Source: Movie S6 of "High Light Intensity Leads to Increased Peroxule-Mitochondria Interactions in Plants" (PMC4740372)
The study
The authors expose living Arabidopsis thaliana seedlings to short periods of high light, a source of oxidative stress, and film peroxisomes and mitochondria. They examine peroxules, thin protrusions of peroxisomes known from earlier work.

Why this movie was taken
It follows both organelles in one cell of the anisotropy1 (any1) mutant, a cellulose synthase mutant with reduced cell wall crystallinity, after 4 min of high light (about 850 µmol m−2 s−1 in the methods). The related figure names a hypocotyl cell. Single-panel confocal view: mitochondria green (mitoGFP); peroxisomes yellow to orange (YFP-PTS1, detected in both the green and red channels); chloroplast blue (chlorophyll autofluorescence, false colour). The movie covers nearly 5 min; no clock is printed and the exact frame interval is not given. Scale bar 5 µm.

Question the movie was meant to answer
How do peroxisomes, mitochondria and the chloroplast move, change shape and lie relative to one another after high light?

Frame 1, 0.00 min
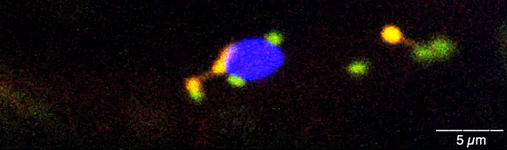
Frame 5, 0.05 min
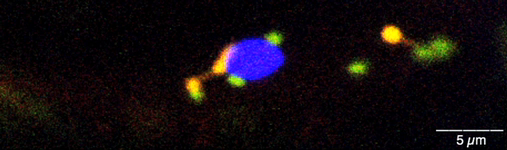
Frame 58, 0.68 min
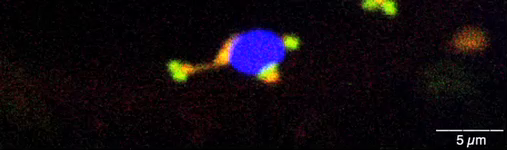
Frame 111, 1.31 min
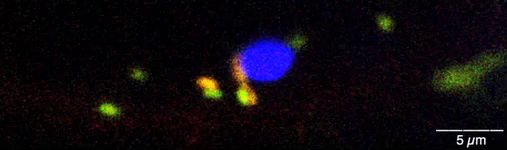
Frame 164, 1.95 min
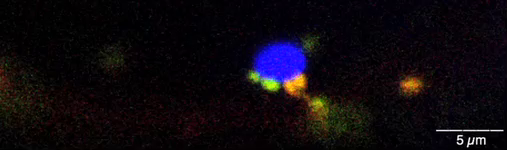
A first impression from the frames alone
The attached peroxisome's position makes an apparent full circuit of the chloroplast rim in about 4 min. Seen: the YFP-PTS1 contact lies at one end (0–1.3 min), the lower flank (about 1.56 min), the lower far side and opposite end (1.85–3.58 min), the top (3.71 min), the upper shoulder of the original end (3.82 min) and that original end again (4.14 min), always in the same rotational sense. The notes give each step but not the circuit. A mitochondrion on the upper flank keeps its place during the first half, arguing against simple in-plane rotation then. Movement is uneven: the contact stays on one side for about 1.5 min while the peroxule is out, then covers nearly half the rim in about 15 s after the peroxule disappears. Inference: the contact may be a slidable adhesion, such as a peroxisome carried on ER that wraps the chloroplast. Rolling of the chloroplast, or replacement by a second peroxisome at the two-patch stage (1.53–1.73 min), could mimic the circuit.

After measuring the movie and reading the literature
Attached peroxisome signal travels nearly around its chloroplast
In one cell filmed after strong light, peroxisome signal stayed against one chloroplast but moved almost all the way around its edge in about four minutes, while the chloroplast's outline did not turn with it, so it may have slid rather than been carried by the rotation that the authors' figure legend names.

After high light, peroxisomes cling to chloroplasts, and the question is whether that grip is fixed or can slip. The tests that would settle it could not be run: no usable mark on the chloroplast, no second optical plane, no single-peroxisome label. What follows rests on one chloroplast.

In this any1 hypocotyl cell the YFP-PTS1 signal begins at the left end of the chloroplast, passes under it to the right end, rests, then goes over the top back to the left. The contact turns about 340 degrees in about 4.2 minutes, mostly in one sense. The first reader's observation holds, with corrections: the circuit is not quite complete, there are short backward steps, and loss of the peroxule is not what frees the contact. The first swing, 114 degrees in about 40 seconds, happened with the peroxule extended. The second, about as large, took 14 seconds and overlapped a fast run of the chloroplast.

The authors show this sequence in Figure 3I, where the association persists "despite the rotation of the chloroplast"; their text says the peroxisome "swiveled around" in the stream. The repositioning is in print. The pixels speak against simple in-plane rotation: in 2 of 2 fast phases, turning the oval outline with the peroxisome fits about two to four times worse than leaving it. In Movie S2 (1 of 1 chloroplast) three peroxisomes separate into a pair and a single, then regroup, which bodies all fixed to one rigid surface could not do. I lean towards a sliding contact, at about even odds.

Several measurements weaken this. An ellipse cannot tell no turn from a half turn, and the outline is nearly round just before the second swing. The rim mitochondrion that held its place during the first swing had earlier shifted about 26 degrees while the peroxisome stood still, and is lost before the second. In S2 the peroxisomes often move as a group, as rotation would give. A soft chloroplast could also turn within an unchanged outline, or roll out of plane.

Identity is the other doubt. Between frames 123 and 148 the body is two patches, and the single body that follows is about twice as bright as the leading patch. One peroxisome may have divided and rejoined, two may have followed one path, or a passing one may have joined.

Later work describes ER between chloroplasts and peroxisomes that relocates both; it is a candidate carrier, unlabelled here. No near-full circuit was found in the other movies, and the low-light control was not tracked. This is a measured re-reading of a published event: modest interest.

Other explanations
A. Chloroplast rotation carrying a fixed contact (the authors' legend), about 20%. For: no slip needed; large chloroplasts are said to oscillate and rotate; S2 peroxisomes often swing as a group. Against: outline test, 2 of 2 fast phases; changed spacing in S2. Out-of-plane rolling or turning inside a constant outline is not excluded.
B. Relay or joining of different peroxisomes, about 27%. For: two patches at frames 123-148, of which the later single body (843) is much brighter than the leading patch (388-435); other peroxisomes streaming past; a small orange spot arriving at frame 188; several lobes by 278-298; a 47 deg step between frames 308 and 313. Against: the leading body with its peroxule looks continuous through the first phase and bright lobes can be followed in the second. Sliding of two bodies would be a mixture of B and the main reading.
C. Segmentation or splice artefact, about 3%: the angle matches the eye, and repeats are duplicated frames.
D. Extended peroxule restrains the contact (hinted by the first reader): not supported, since 1 of the 2 fast swings happened with the peroxule out.

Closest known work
Nearest, PMC4740372 (source, opened): the same event, read as chloroplast rotation with persistent association and peroxisome swivelling. Left as new: the measured angle (about 340 deg in about 4.2 min), the finding that the outline does not turn with it, and the spacing change in S2.
PMC8990311 (opened by keyword): ER lies between chloroplasts and peroxisomes or mitochondria, and its rearrangement relocates them; a possible carrier, but no circuit in the passages read.
PMC10726010 (opened by keyword): ER contacts and plastids move in tandem; large chloroplasts 'oscillate and rotate', which supports rival A.
PMC9632854 (abstract opening only, not opened): quantifies peroxisome-chloroplast interactions; movement around the rim unknown.
PMC7935954 (abstract opening only, not opened): mitochondrial movement during association with chloroplasts; analogous, different organelle.

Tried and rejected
Chloroplast texture as a rotation mark: blue is saturated (fraction 0.68-0.78) and its 0.99-1.0 consecutive correlation likely reflects the clipped disc; red bleed-through correlates only -0.11 to 0.45 between neighbours. Neither was used. Integrated orange signal beyond frame 303 (about 1600) includes other bodies or chlorophyll bleed and was not used. A first mitochondrial script failed and was rerun; its movement correlation with the chloroplast (0.965) is partly built in, because the search window follows the chloroplast. The S2 unwrapped total (-424 deg) was not taken as a net circuit, because the 2+1 split and crowded last frames make the mean angle unreliable. All 40 calls were used before the final check, so S1 and S5 tracking, S4 and Fig 1 remain undone.

